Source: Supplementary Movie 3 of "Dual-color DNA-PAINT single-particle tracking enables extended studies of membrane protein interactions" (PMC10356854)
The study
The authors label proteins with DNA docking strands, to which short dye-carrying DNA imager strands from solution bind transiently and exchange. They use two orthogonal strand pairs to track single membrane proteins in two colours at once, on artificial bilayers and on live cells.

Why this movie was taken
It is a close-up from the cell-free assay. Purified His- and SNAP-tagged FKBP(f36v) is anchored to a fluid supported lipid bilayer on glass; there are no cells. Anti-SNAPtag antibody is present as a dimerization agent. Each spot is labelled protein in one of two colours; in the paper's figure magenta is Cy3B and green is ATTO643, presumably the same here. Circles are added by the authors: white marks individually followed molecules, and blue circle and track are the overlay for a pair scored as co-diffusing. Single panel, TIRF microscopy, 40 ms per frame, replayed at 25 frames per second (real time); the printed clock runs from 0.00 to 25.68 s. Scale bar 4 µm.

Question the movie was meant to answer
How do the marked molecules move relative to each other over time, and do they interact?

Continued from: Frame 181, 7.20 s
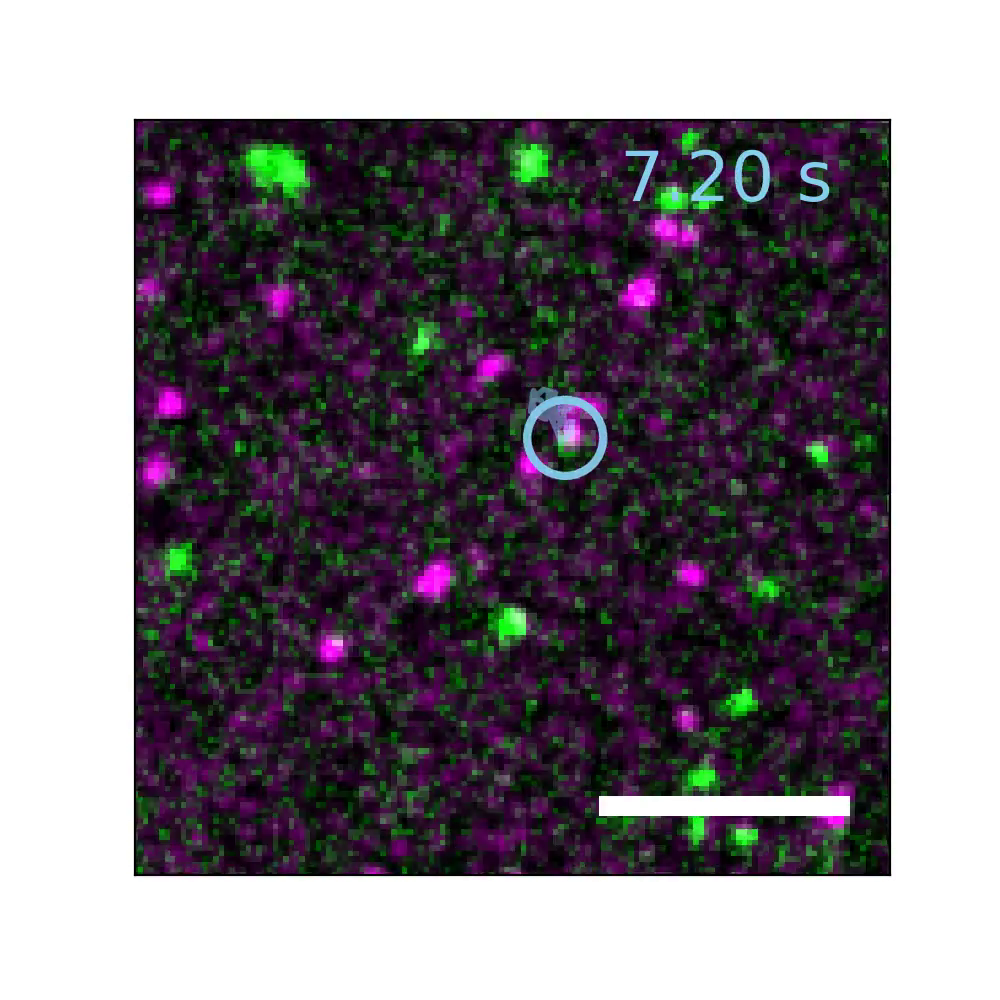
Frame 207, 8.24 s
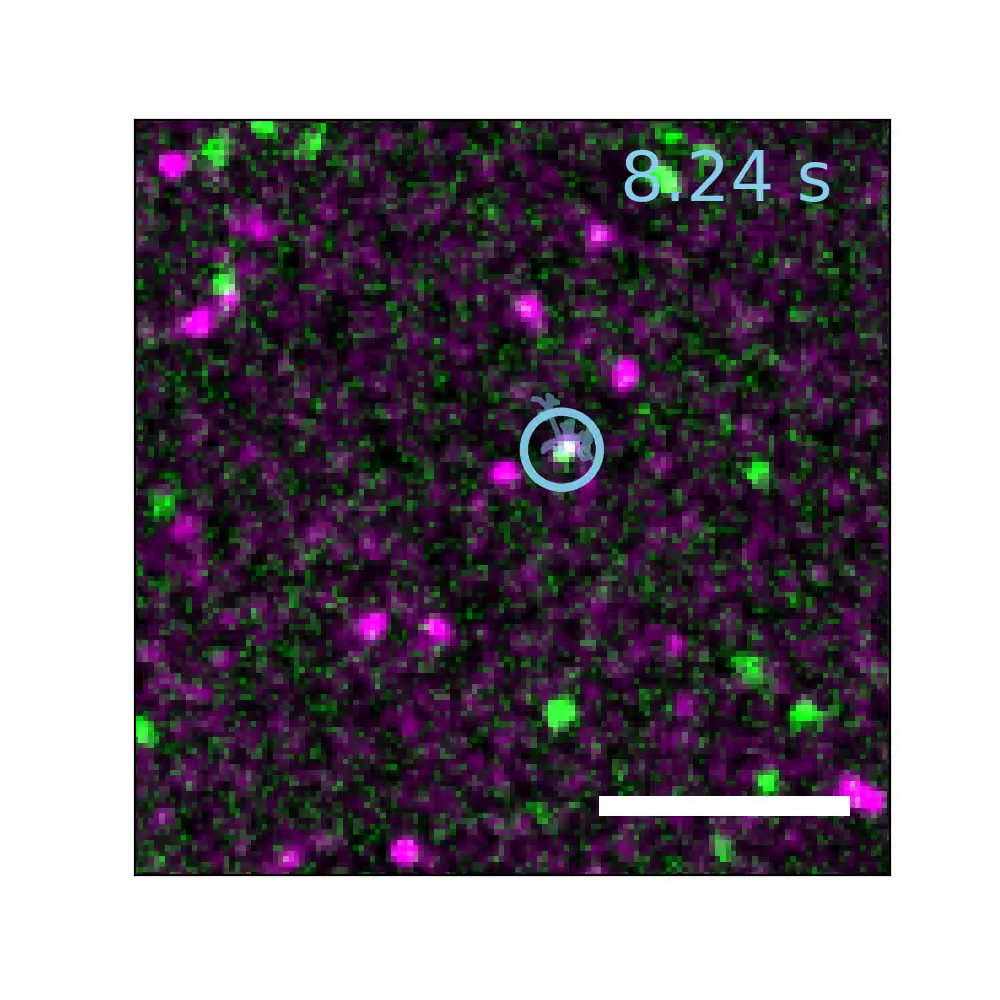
The probable antibody-bridged dimer remains intact about 5.8 s after co-diffusion was first scored, its Cy3B and ATTO643 signals overlapping at every sampled time. It wanders by about 0.1–0.4 µm between samples and ends only 0.2 µm from where it started. Its Cy3B signal weakens at 8.08 s and recovers by 8.16 s, so flicker or brief imager exchange is likelier than loss of the protein.

The flanking Cy3B proteins do not join it. One comes within about 0.4 µm at 7.28 s and again at 7.68–7.76 s, but by the end they lie about 1.0 and 1.6 µm away.

An ATTO643 protein that appears to be the same molecule from 7.20 to 7.84 s often steps about 1 µm in 0.16 s and diffuses at about 1 µm²/s, roughly seven times faster than the dimer. It is among the fastest in view; other ATTO643 proteins over the same interval range down to about 0.1–0.2 µm²/s. Doubling identical anchors should only about halve mobility, but here the partners were unequal. Before pairing the Cy3B protein moved at about 0.16 µm²/s and the ATTO643 protein at about 0.7. If their drags simply add, the pair should move at about 0.13 µm²/s, close to what is seen. The slowness therefore comes mostly from whatever already slowed the Cy3B protein, perhaps an unseen partner.

Elsewhere, a Cy3B–ATTO643 pair meets by 8.08 s and stays close at 8.24 s, too briefly to call binding.

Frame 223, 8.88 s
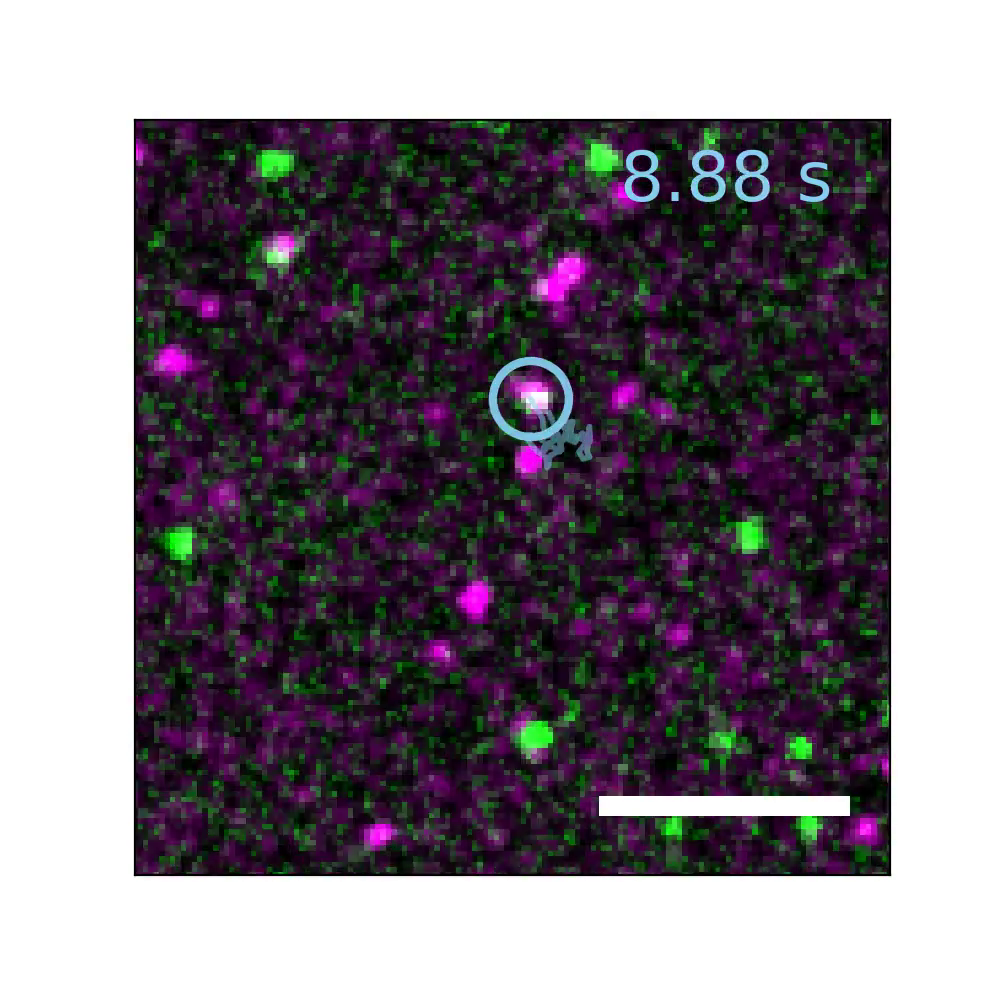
The probable antibody-bridged dimer stays together, now about 6.4 s after co-diffusion was first scored. It moves 0.6 µm between 8.32 and 8.48 s, shifts little until 8.80 s, then steps about 0.5 µm at the end, where Cy3B and ATTO643 are again superimposed. During the pause its Cy3B signal falls to about two thirds of normal, from 8.56 to 8.80 s, while ATTO643 holds steady, and Cy3B is bright once more at 8.88 s. An imager leaving and being replaced is the simplest reading.

A neighbouring Cy3B protein provides a control: it sits only about 0.6–0.7 µm from the dimer for much of the interval, but is left 1 µm behind by that last step. Because it lay close while the dimer's own Cy3B signal was weak, a partner swap cannot be strictly excluded. This neighbour itself moves slowly without a visible partner, so slow diffusion alone does not identify a dimer.

Two other Cy3B proteins approach from 1.6 to about 0.5 µm apart and remain resolved, still too distant for an antibody to bridge.

The Cy3B–ATTO643 neighbours close at 8.24 s separate by more than 1 µm by 8.48 s, fitting a chance encounter. What is probably the same ATTO643 protein then overlaps a Cy3B protein at 8.80–8.88 s, possibly a new capture, but two sampled times cannot establish binding.

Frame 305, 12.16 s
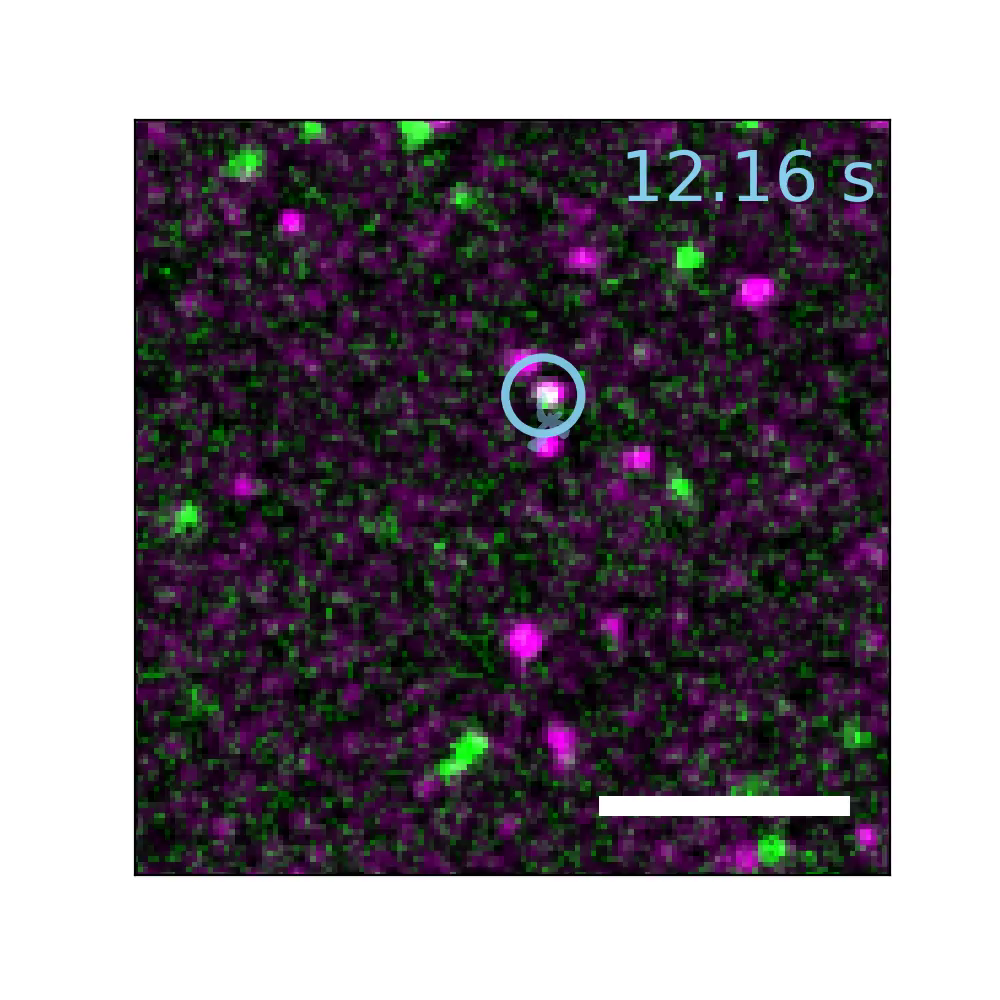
The probable antibody-bridged dimer appears to persist about 9.8 s after co-diffusion was first scored, although its Cy3B signal drops out twice, briefly. The pair moves about 0.7 µm by 9.44 s, lingers until 10.56 s, then wanders back, ending 0.2 µm from where it began. Over this stretch it diffuses at only about 0.08 µm²/s.

Cy3B falls to about a third of its usual brightness at 11.04 s, is back at 11.12 s, dims again at 11.20 s and has recovered by 11.28–11.36 s, while ATTO643 stays visible. Both then remain overlapped through a further 0.7 µm displacement. Such dips of a few frames match the short interruptions seen when no emitting imager is bound in other exchange-based tracking on bilayers (PMC8295357); dye blinking is also possible. A swapped partner cannot be excluded, because Cy3B proteins crowd the pair: one comes within about 0.4–0.5 µm at 9.60–9.92 s and again near 10.64 and 11.68–12.00 s, and others lie about 0.7–1.2 µm away during the dropout.

The unmarked pair overlapping at 8.88 s was probably not a stable capture: its likely members are about 0.6 µm apart at 9.44 s, meet again at 9.92 s, then separate by 10.56 s.

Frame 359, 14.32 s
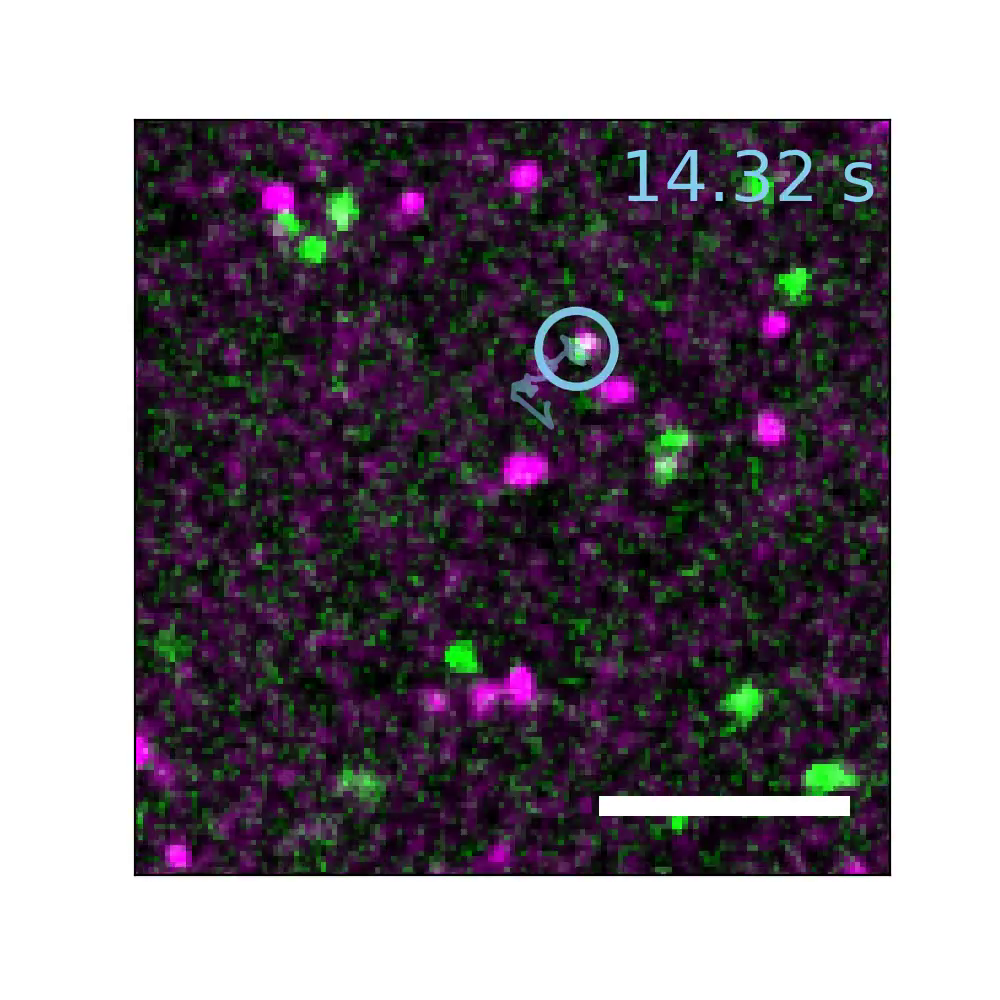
The probable antibody-bridged dimer survives another 2 s, reaching nearly 12 s of co-diffusion. It first backtracks about 0.35 µm, moves about 0.7 µm by 12.88 s, pauses until 13.28 s, then travels about 0.8 µm by 13.92 s and barely shifts again. The Cy3B and ATTO643 signals remain together through both moves, so linkage still explains them better than coincidence.

The Cy3B partner's identity is less secure. Cy3B neighbours about 0.7–0.8 µm away at 12.16 s close in, and one merges with the dimer's Cy3B signal around 12.24–12.32 s and again at 12.56–12.64 s, when that signal is broader and brighter. A Cy3B protein then emerges, about 0.4 µm off at 12.72 s, 0.8 µm at 12.88 s and more than 1 µm by 13.28 s. A passing encounter is simplest, but the Cy3B protein that stayed need not be the one that arrived. The broad Cy3B signal at 13.92 s could be another close passer-by, while the small dye offset at 14.32 s is within localization noise.

An unmarked Cy3B–ATTO643 pair stays within about 0.4 µm from 13.44 to 13.84 s but then parts, too short a contact to call binding. Two Cy3B neighbours appear to merge by 14.32 s; overlap alone cannot show same-colour binding.

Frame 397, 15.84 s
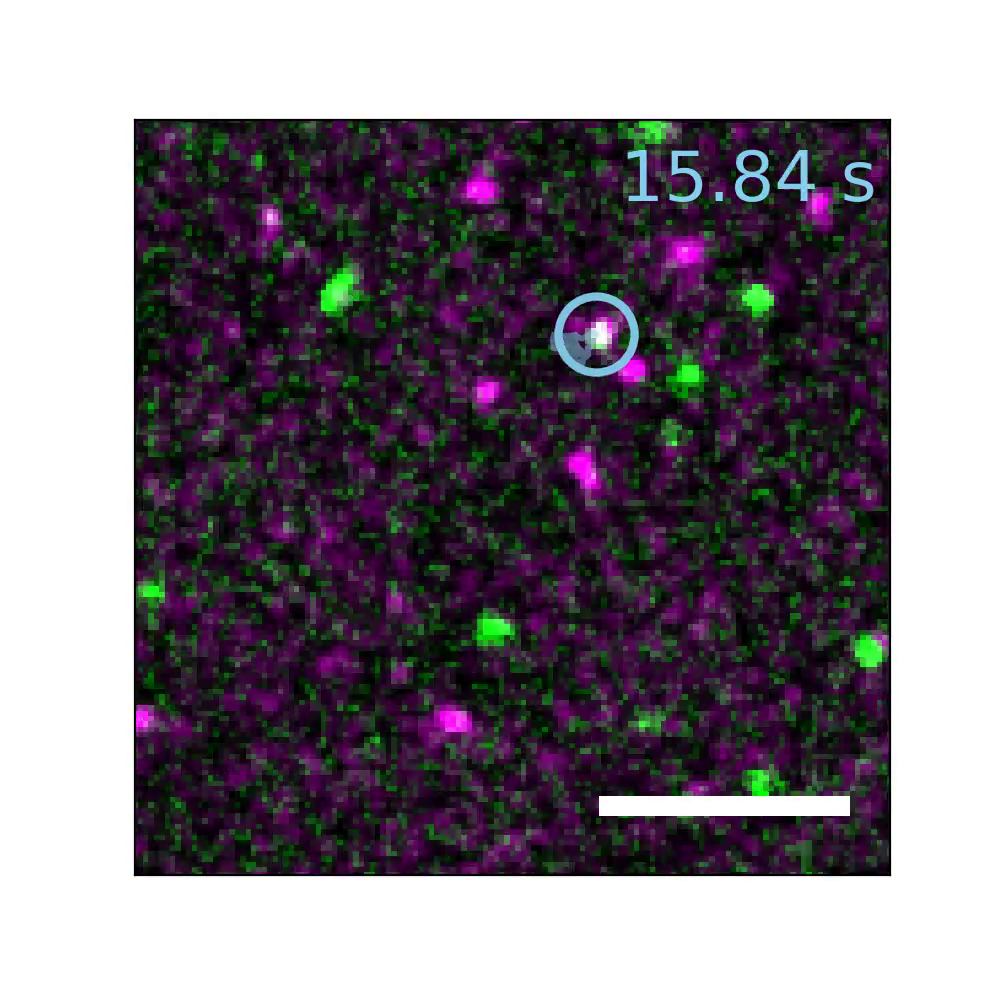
The probable antibody-bridged dimer holds together for another 1.5 s, about 13.4 s after co-diffusion was first scored, despite a second dropout of its Cy3B signal. At 14.56–14.72 s Cy3B weakens, falling at 14.64 s to less than half its usual brightness, while ATTO643 remains; both are bright again by 14.80 s. The nearest Cy3B neighbour lies about 0.75–0.9 µm away as Cy3B fades and farther off as it returns, so loss and replacement of an imager, or blinking, explains this better than a partner swap. The pair moves nearly half a micrometre by 14.88 s, reverses, and ends about 0.4 µm from its start. Such confined wandering adds less evidence of linkage than earlier large shared steps.

The dimer then meets an additional Cy3B protein. It approaches from about 0.9 µm at 15.12 s, extends or doubles the Cy3B signal from 15.36 to 15.60 s, and lies about 0.7–0.8 µm away by 15.76–15.84 s. A passing encounter is simplest, since a two-armed antibody holding two SNAP tags has no free arm; a Cy3B partner swap cannot be excluded.

Elsewhere, one unmarked Cy3B–ATTO643 pair stays within about 0.4 µm from 14.96 to 15.76 s, nearly a second. It could be a short-lived complex, but it travels only about 0.2 µm overall, so lingering by chance remains possible. Cy3B neighbours that merged at 14.32 s separate by more than 1 µm by 15.04 s, so they were probably not stably bound.

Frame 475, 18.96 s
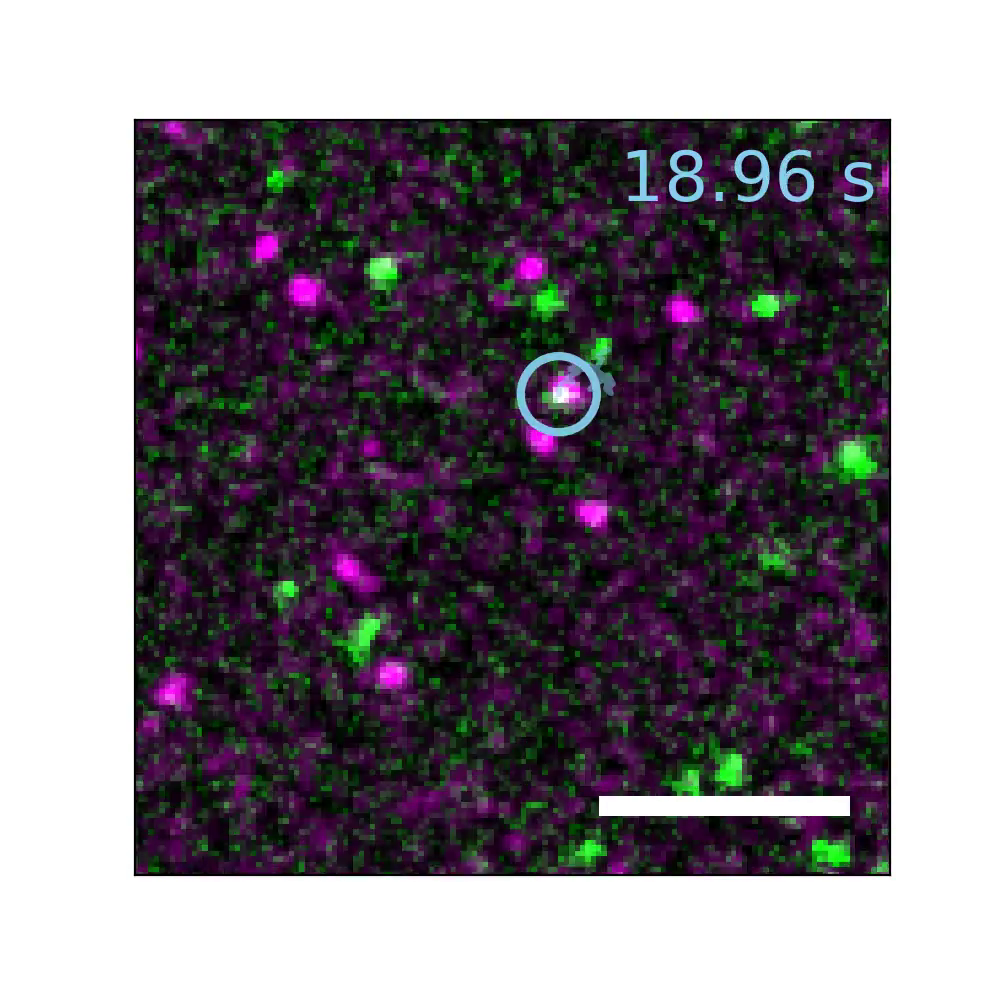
The probable antibody-bridged dimer persists, its Cy3B and ATTO643 signals together at every sampled time, about 16.6 s after co-diffusion was first scored. It moves about 0.7 µm by 16.32 s, reverses by about 0.8 µm, makes another step of over half a micrometre, lingers from 17.44 to 18.40 s, then shifts about 0.7 µm. These shared moves imply a diffusion coefficient of about 0.13 µm²/s, in line with the earlier slowness. The pause could be transient sticking, but it is also within what ordinary diffusion gives.

An additional ATTO643 protein keeps company with the dimer during and after the pause. It stays within about 0.7–1.3 µm from 17.52 to 18.24 s, comes to about 0.4 µm at 18.32–18.40 s and again at 18.88 s, and lies about 0.9 µm away at 18.96 s. It is itself slow, and its varying gap means it is not linked. A passing encounter is simplest, though an ATTO643 partner swap cannot be excluded. The dimer's Cy3B signal is at about half its usual level at 18.32–18.40 s and bright again soon after, fitting flicker or imager exchange; a Cy3B neighbour, about 0.8 µm away, remains distinct.

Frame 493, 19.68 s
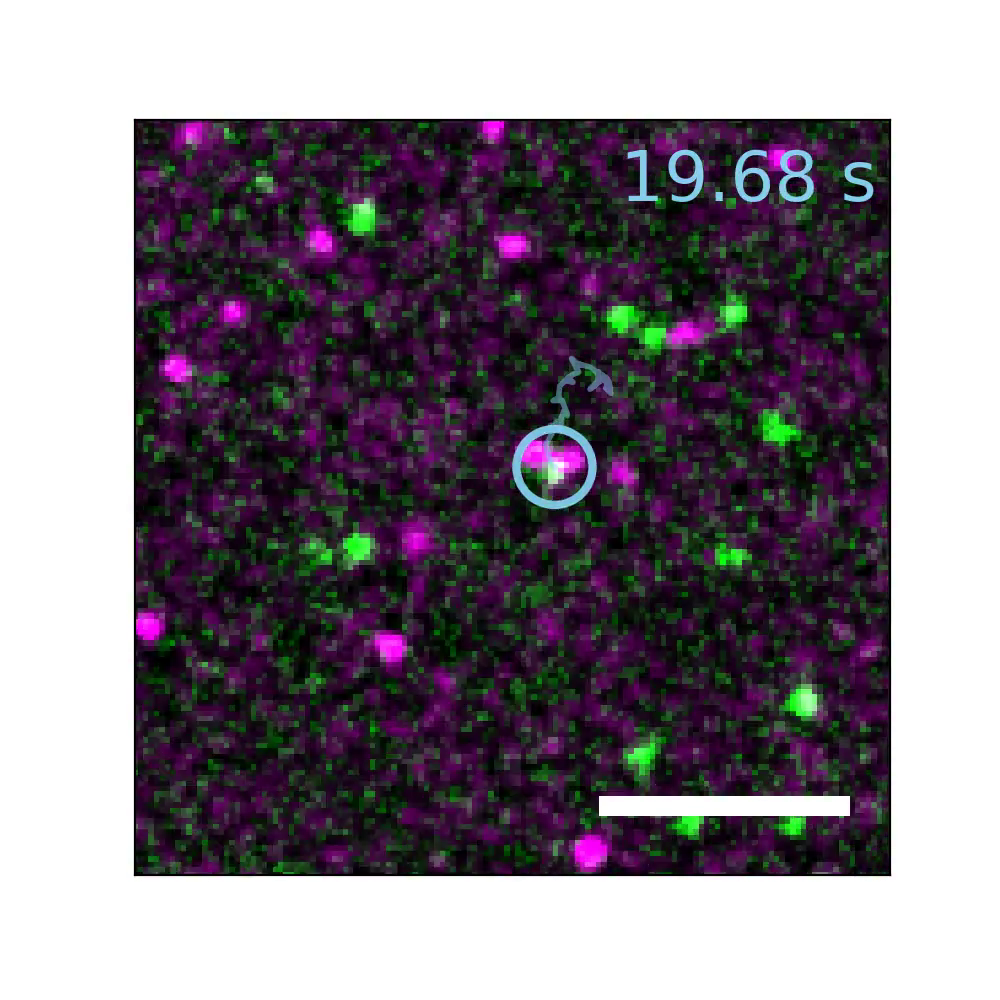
The probable antibody-bridged dimer holds together through one of its longer recent runs, moving about 1.2 µm in 0.72 s, with roughly half a micrometre of that between 19.44 and 19.52 s. Its ATTO643 and Cy3B signals travel together, about 17.3 s after co-diffusion was first scored. This is faster than the earlier diffusion estimate predicts on average, but within the scatter of a random walk.

The run carries the dimer alongside a Cy3B neighbour that stays within about half a micrometre of its starting place. That neighbour does not share the displacement, so it is probably not linked. By 19.68 s, however, Cy3B proteins lie on both sides of the ATTO643 signal, about 0.3–0.4 µm from it, leaving the partner's identity uncertain again.

The adjacent ATTO643 protein noted earlier is now about 2.6 µm away, supporting a passing encounter. An unmarked Cy3B–ATTO643 pair also approaches to 0.4 µm at 19.20 s, then separates to about 2 µm.

